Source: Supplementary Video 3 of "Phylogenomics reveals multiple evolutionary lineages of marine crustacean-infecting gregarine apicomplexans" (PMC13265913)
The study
The authors dissect crustaceans collected in British Columbia, Canada, isolate single gregarine cells (single-celled parasites, here from the host intestine), record their form and behaviour by light microscopy, and sequence single-cell transcriptomes to place them on the apicomplexan tree.

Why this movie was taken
It is part of the basic description of one species, Thiriotia zilla, from juvenile sharp-nosed crabs (Scyra sp.) collected at Clover Point, Victoria. It shows a trophozoite (the feeding stage) outside the host. Cells were imaged live with transmitted light on an inverted microscope with a digital camera; there is no stain or fluorescent marker and no experimental treatment is described. Single panel. No labels, clock or scale bar are visible in the two frames seen; the paper gives this species as roughly 1.8 mm long and 0.15 mm wide. Frame interval and playback speed are not stated, and many frames in the file are repeats. Which end of the cell is anterior is not marked.

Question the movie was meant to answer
What does the living trophozoite do over time, in its position and in its shape?

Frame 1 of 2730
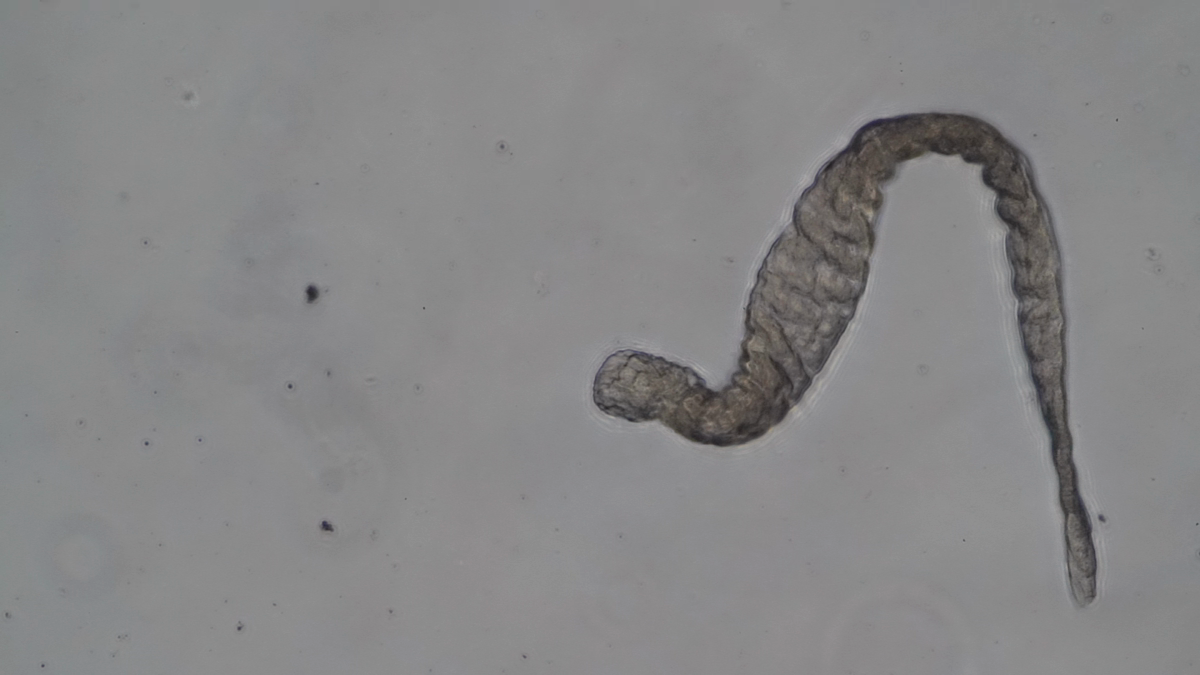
This whole animal-like body is one cell: a *Thiriotia zilla* trophozoite, the feeding stage that lives in the crab's intestine, now isolated in fluid without host tissue to hold or push against. In eugregarines, a trophozoite is bounded by a pellicle, a plasma membrane backed by flattened inner membranes, supported by filaments and usually thrown into fine lengthwise folds; microtubules beneath it have not been observed (PMC9250747). Inside lies cytoplasm packed with amylopectin, a storage carbohydrate. Many gregarines glide using actin and myosin associated with the pellicle; others bend, pulse or send contractions along the body. The movie asks which of these this cell does, and whether changing shape actually carries it anywhere.

The cell starts strongly deformed. It makes two opposite bends, with a blunt, bulbous end, a broad middle and a long taper to a slightly swollen tip. In a relative, *Thiriotia pugettiae*, the front is rounded and the rear tapers (PMC3069048), so the blunt end is probably the front. The cortex is buckled into coarse creases, crowded on the inner side of the bends, as expected where a flexible pellicle is shortened. The broad region transmits more light than the bends, so granular cytoplasm may be unevenly distributed or compressed there. The continuous outline suggests an intact cell. One frame cannot separate active contraction from passive folding, or wrinkling from osmotic shrinkage; later movement should tell.

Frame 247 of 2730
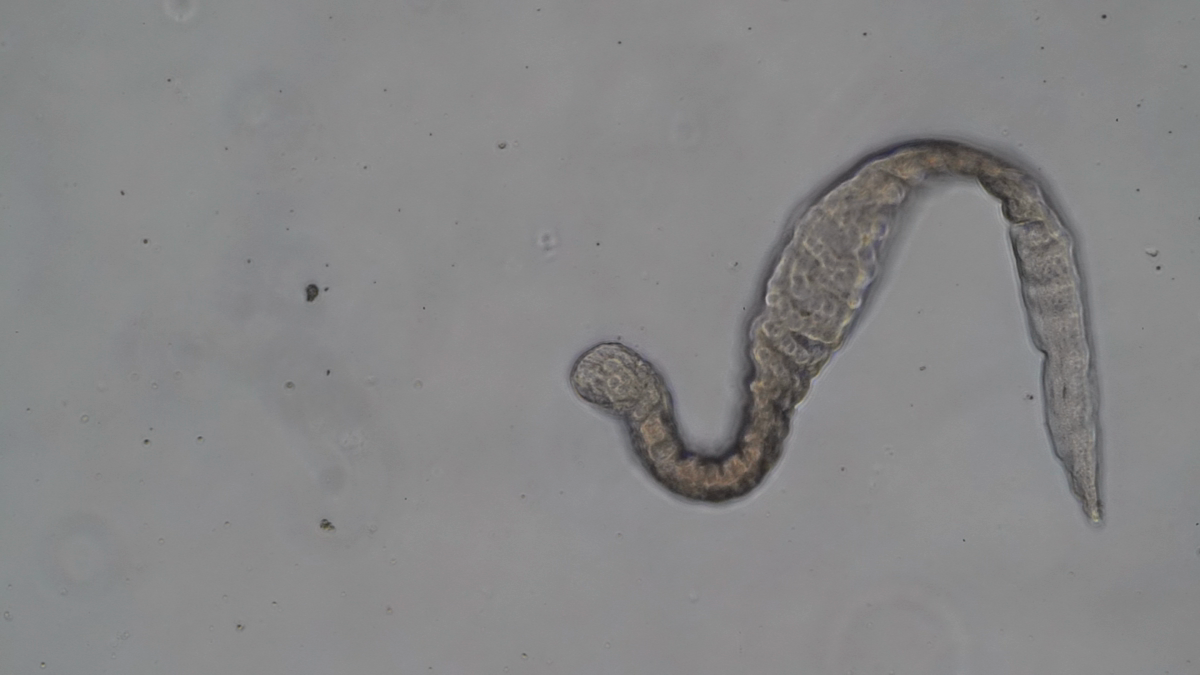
The trophozoite is gliding slowly along its own axis, blunt end leading, while its bends stay nearly in place. Folds in the broad middle advance toward the blunt end past stationary particles by about 7-10% of the body length, yet keep their distance from that end, and the cell's total length hardly changes. The tapered arm therefore shortens mainly because the body is drawn through the upper bend, and passive folding is a weaker explanation. In other eugregarines gliding depends on actin, with actin and myosin lying in the pellicle folds (PMC3849649), but nothing here identifies the motor.

Reshaping accompanies the advance. The blunt end moves only about 3% of the body length, so the faster middle pushes slack into the bend behind it, which deepens into a narrower U. The adjoining part of the broad middle slims, while the arm broadens and its thin stretch and swollen tip merge into a pointed end; cytoplasm is probably being displaced between regions. The coarse creases in the broad middle give way to a granular texture, partly because focus shifts, so that change alone cannot show cortical relaxation.

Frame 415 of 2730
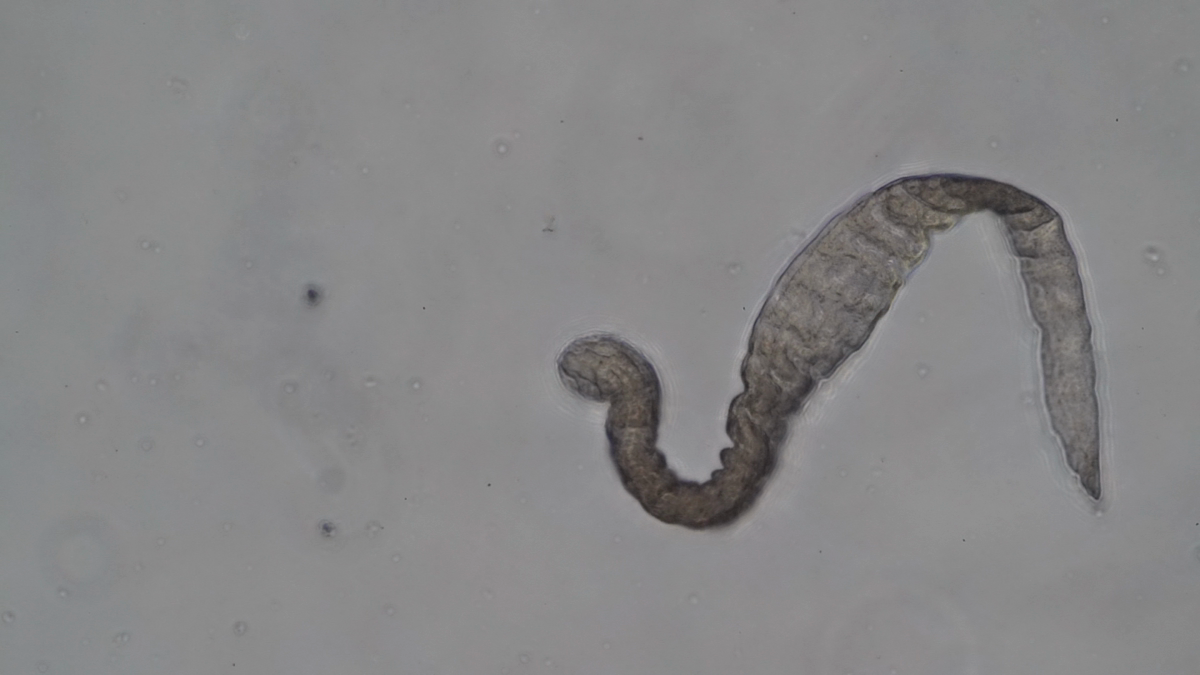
The trophozoite keeps gliding along its axis with the blunt end leading, but not all parts advance equally. The middle moves forward by about 6-7% of the body length, the arm and tip by only about 2%, and overall length hardly changes, so this is not a general contraction. The upper bend takes up the difference: it sinks toward the tapered tip, and a sharp kink forms where arm and bend meet. At the front, the blunt end also lags behind the middle, so the U beside it deepens, and its inner cortex buckles into regular scallops while the outer side stays smoother. This is what a pellicle that folds rather than compresses should do when one side shortens, with excess surface stored in the folds and available for re-extension.

Transverse creases are again visible in the broad middle after a focus change, so its earlier granular look was largely focal and not cortical relaxation. The middle also looks somewhat fuller, consistent with displaced cytoplasm. Both bends persist near their places while the body slides through them, which a cell merely drifting in the fluid would not do.

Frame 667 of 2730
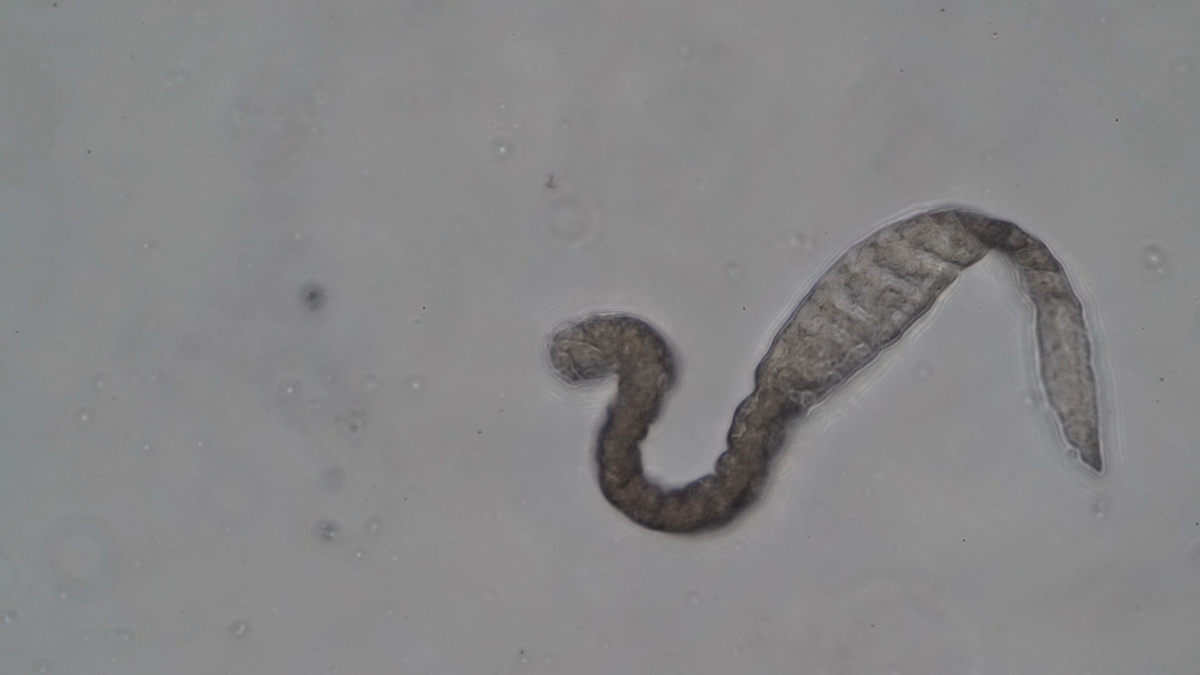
The trophozoite shifts girth along itself toward the tapered tip, a slow, peristalsis-like change, while the body as a whole continues to glide the other way, blunt end first. Beside the U, the neck tightens and meets the broad middle at an abrupt shoulder. The far end of the broad middle fills out into the upper bend, while the dark, constricted zone that sat at that bend moves past it into the base of the arm. The sharp kink persists through most of the interval, then rounds off late. Probably a band of cortical contraction squeezes cytoplasm ahead of it, with dense granules or crowded folds darkening the narrow regions.

The broad middle slims somewhat and its transverse folds become more distinct. These folds move toward the blunt end by about 8% of the body length, opposite to the girth change, so the narrowing passes over the body's surface and is not carried by it. The U widens and its inner scallops soften, though focus is also poor there. The blunt end hooks over more strongly, as if lagging behind the advancing middle, and the arm shortens further as its base is drawn through the bend.

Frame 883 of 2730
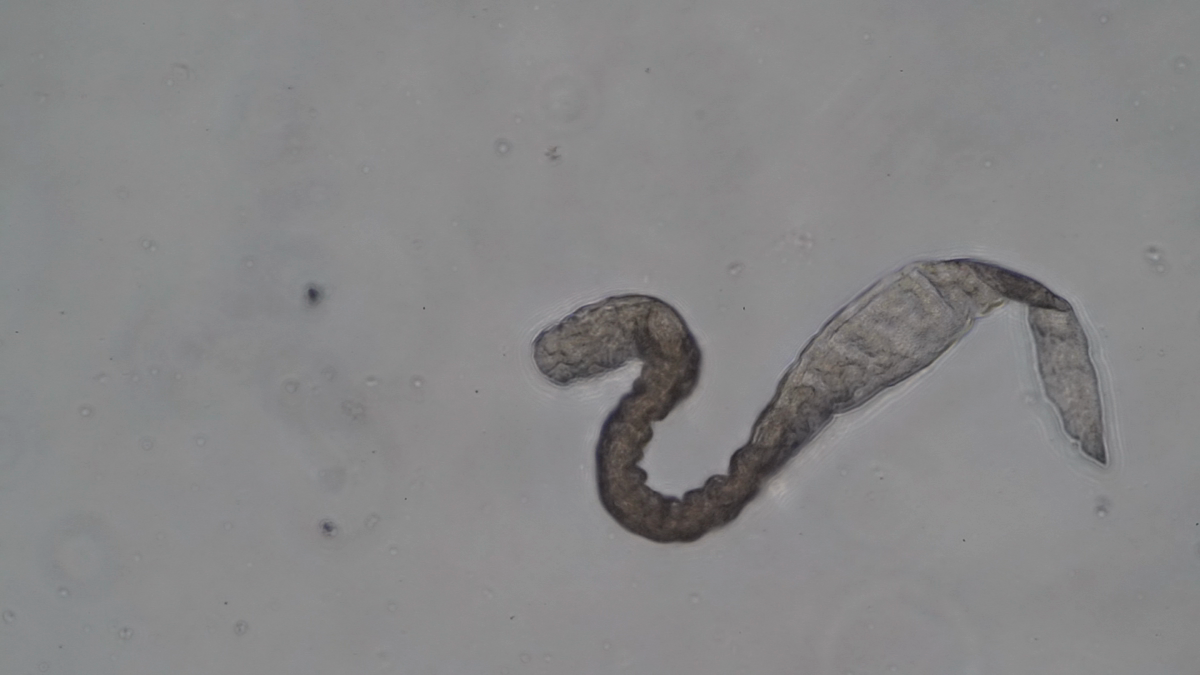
The trophozoite now shifts girth toward both ends, so its contraction is not a simple one-way wave. The blunt end thickens and clears beyond its hook, while the neck's abrupt shoulder gives way to a gradual taper as narrowing spreads into the base of the broad middle, which slims. Cortical contraction in the neck and middle probably drives cytoplasm outward, although local relaxation at the blunt end could also let it fill.

Gliding continues through these changes: neck and middle advance toward the blunt end by about 6-7% of the body length, passing through the stationary U. The tip hardly moves, so the rear bend supplies the length: the upper bend sinks, and the dark, narrow zone stays pressed against the base of the arm, where the kink sharpens again. The middle's many transverse folds become less distinct, leaving one strong crease near the bend, perhaps where the pellicle is folding. The U's inner scallops look crisp again as focus improves, so their earlier softening was weak evidence for unbuckling.

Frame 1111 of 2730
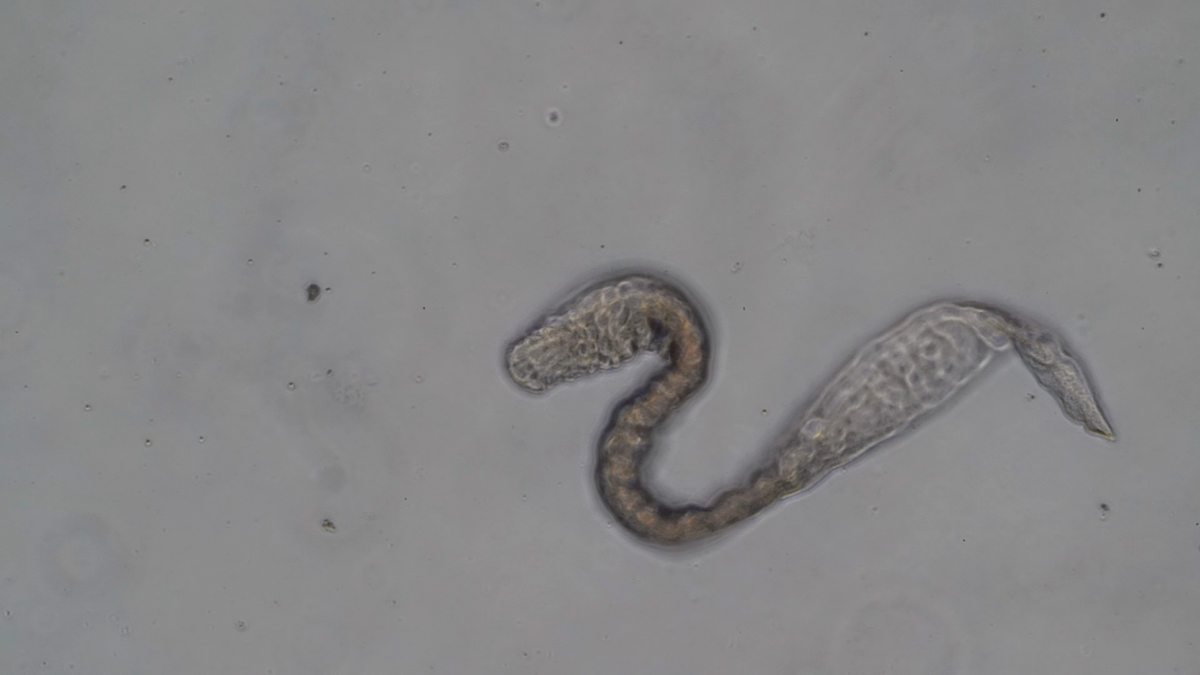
The trophozoite glides forward with its blunt end leading and its body feeding through the stationary U. The middle advances by roughly 7-9% of the body length, while the blunt end moves outward about 3% and its hook opens into a broader arch. The narrow neck lengthens, slims and extends into the base of the broad middle, which becomes a shorter, tapered spindle, so narrowing is spreading tipward over the advancing body. Cortical squeezing in the neck and middle probably moves cytoplasm, although no flow is visible inside the cell.

The tip advances only about 1%. The upper bend therefore sinks further, its curve being used up as the body ahead pulls away. The arm, which earlier widened, now narrows markedly, mostly in the later part of the interval. It may be losing cytoplasm toward the middle, or the pellicle may be twisting or folding so that a flattened arm is seen edge-on. This weakens the idea of girth shifting toward both ends.

The U's inner scallops smooth as the neck slims, consistent with folds being drawn out, but focus shifts too. The cobbled surface over the middle and blunt end may likewise be pellicle buckling revealed by focus.

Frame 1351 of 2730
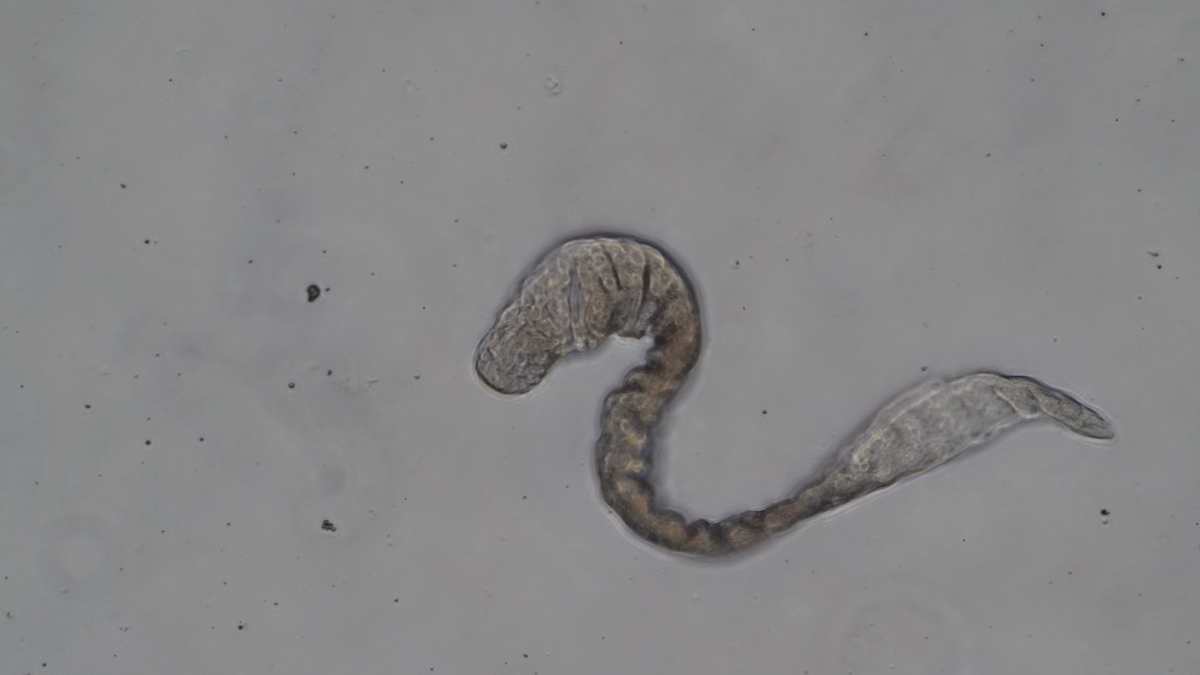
The trophozoite keeps sliding forward through the U, and its front swells as the body behind gains on it. The neck and middle advance by about 7-8% of the body length, whereas the blunt end moves only about 3%, so material probably crowds into the arch. Deep transverse creases appear on the inner side of the swelling arch, where the blunt end curls down more strongly and the pellicle must fold. The spindle shortens and slims as narrowing advances into its base, so cytoplasm may also be squeezed through the neck into the blunt half, although no flow is resolved.

The upper bend sinks steadily while the tapered tip hardly moves, opening the kink into a shallow curve: the rear bend is being pulled straight by the advancing middle. The arm stays thin and dark for most of the interval, then late on becomes clearer and broader with a rounded tip. This could be refilling, but untwisting of a flattened arm fits as well. Inner scallops in the U are again pronounced, consistent with renewed buckling, and they shift along the limb while the U itself stays put.

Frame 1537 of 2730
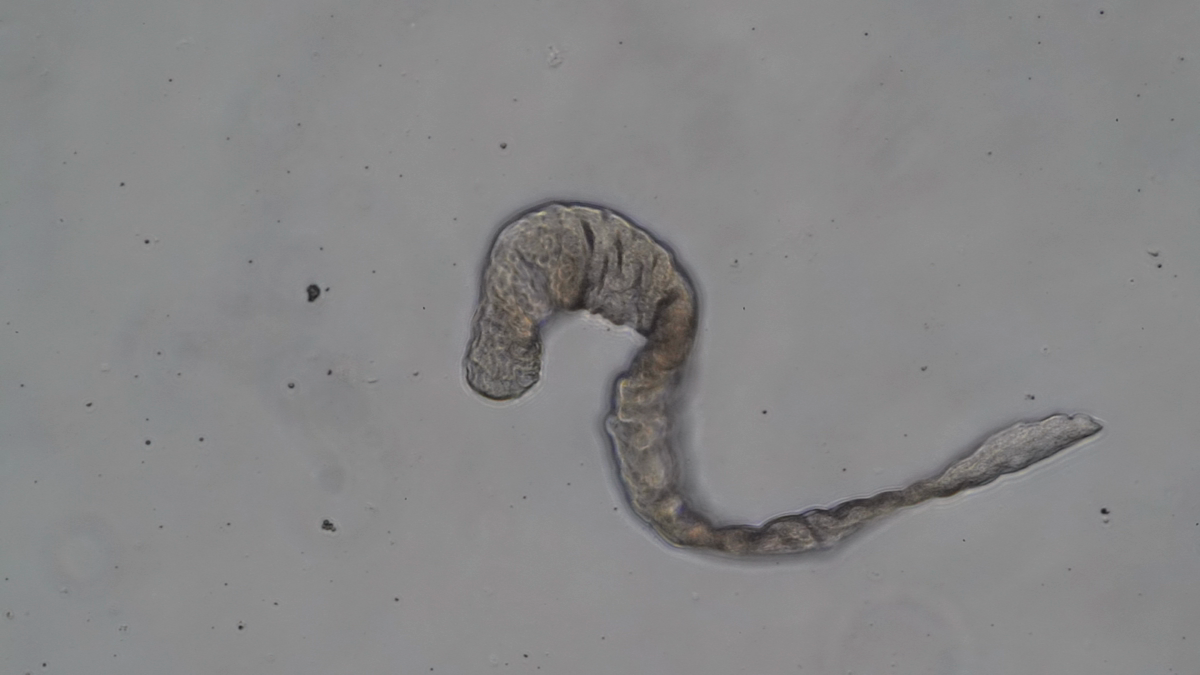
The trophozoite is refilling part of its neck while its tapered half empties, the clearest sign so far that narrowing moves along the body and reverses behind itself. The narrow zone spreads steadily toward the tapered tip and the pale spindle shrinks to a small blade. Meanwhile the U's limb widens and clears, followed late by a short stretch just past the U. Only a short, dark constriction remains beside the swollen arch. Along this stretch darkness tracks narrowing, as expected if granules or folds are crowded there.

A sealed contraction ring moving tipward should inflate the tip. It does not, so cytoplasm probably leaks back through the neck as the spindle contracts; flattening or twisting of the spindle could exaggerate its loss.

Gliding continues beneath this wave. The limb and neck advance toward the blunt end by about 4-6% of the body length, the upper bend straightens early, merging the arm into the spindle, and the tip later follows. The blunt end advances less; the arch widens and the end curls further down. The limb's inner edge smooths while its outer edge grows lumpy, so buckling is not confined to the inside of bends.

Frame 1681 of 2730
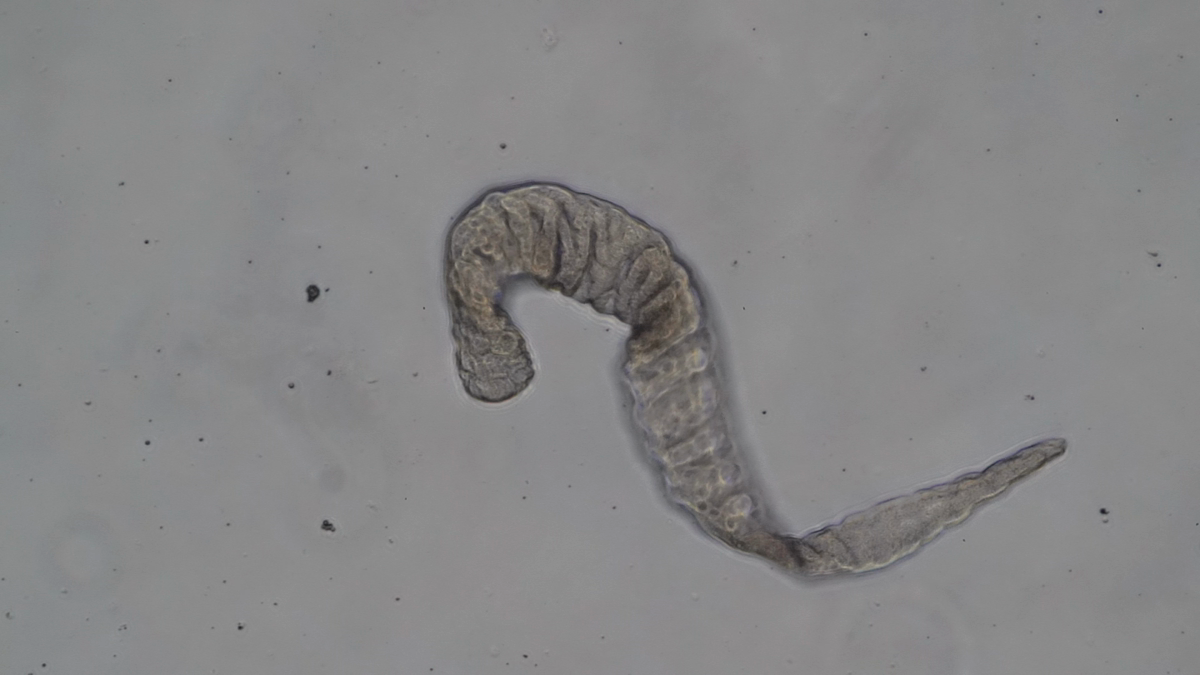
The trophozoite is refilling behind the narrowing, which has now run out to the tapered tip. The small blade near the tip slims first; then the stretch just past the U broadens steadily into a new pale blade. Wave-like cortical contraction followed by relaxation fits this order. However, a flattened arm rotating about its axis could also swap broad and edge-on views, and the dark, pinched zone still separating arm from limb may be a twist, since oblique folds cross it.

The limb widens while marks on its surface spread apart by less than a tenth, so its girth grows without much change in length. As the constriction beside the arch relaxes and the arch slims, cytoplasm probably returns from the blunt half. The limb bulges between transverse creases, as a pellicle with regularly spaced stiff or contracted bands would.

The cell still glides along its axis: the front half advances about 3-5% of the body length and the tip is drawn in behind it. The blunt end stops advancing and hooks tighter, with creases spreading around the arch, so the oncoming body goes into curling the front. The limb straightens and the U sharpens and shifts toward the tip, so this bend is no longer fixed.

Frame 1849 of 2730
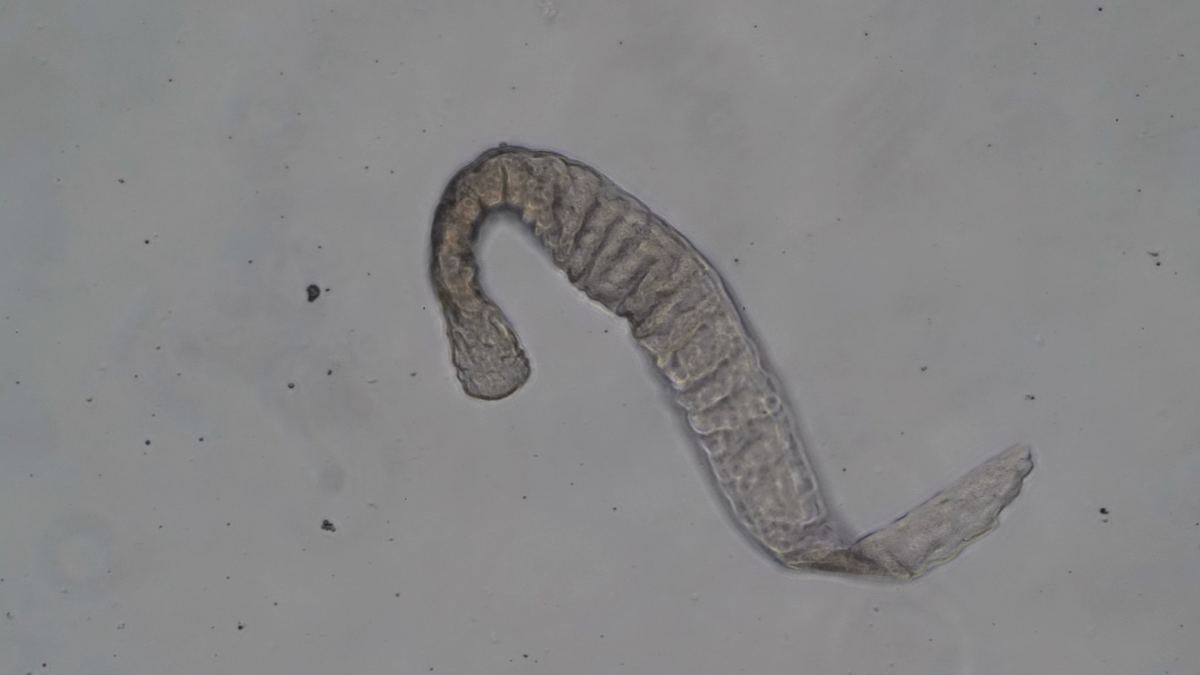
The trophozoite is opening its middle into one broad trunk while a new narrowing forms near the blunt end. The old constriction between arch and limb steadily relaxes until their outlines merge, and the limb keeps widening. Meanwhile the curve above the blunt end slims and darkens, leaving that end as a flared knob on a neck. The neck lengthens as it slims, and the whole cell lengthens by about 5%, as expected of circumferential squeezing; contraction there probably also sends cytoplasm into the relaxing trunk. With the earlier narrowing already run out to the tip, this may begin a second wave from the blunt end, as expected of repeated peristalsis.

The tapered tip broadens early into a pale, ragged-edged blade, then retracts. The dark pinch and the U shift tipward together, so the trunk lengthens partly by taking in the arm's base. The pinch still looks like a twist between trunk and a flattened blade.

The front of the trunk glides about 5% of the body length toward the blunt end, and the tip follows. The blunt end scarcely moves, so the advancing body feeds the curve behind it: the front is curling, not travelling.

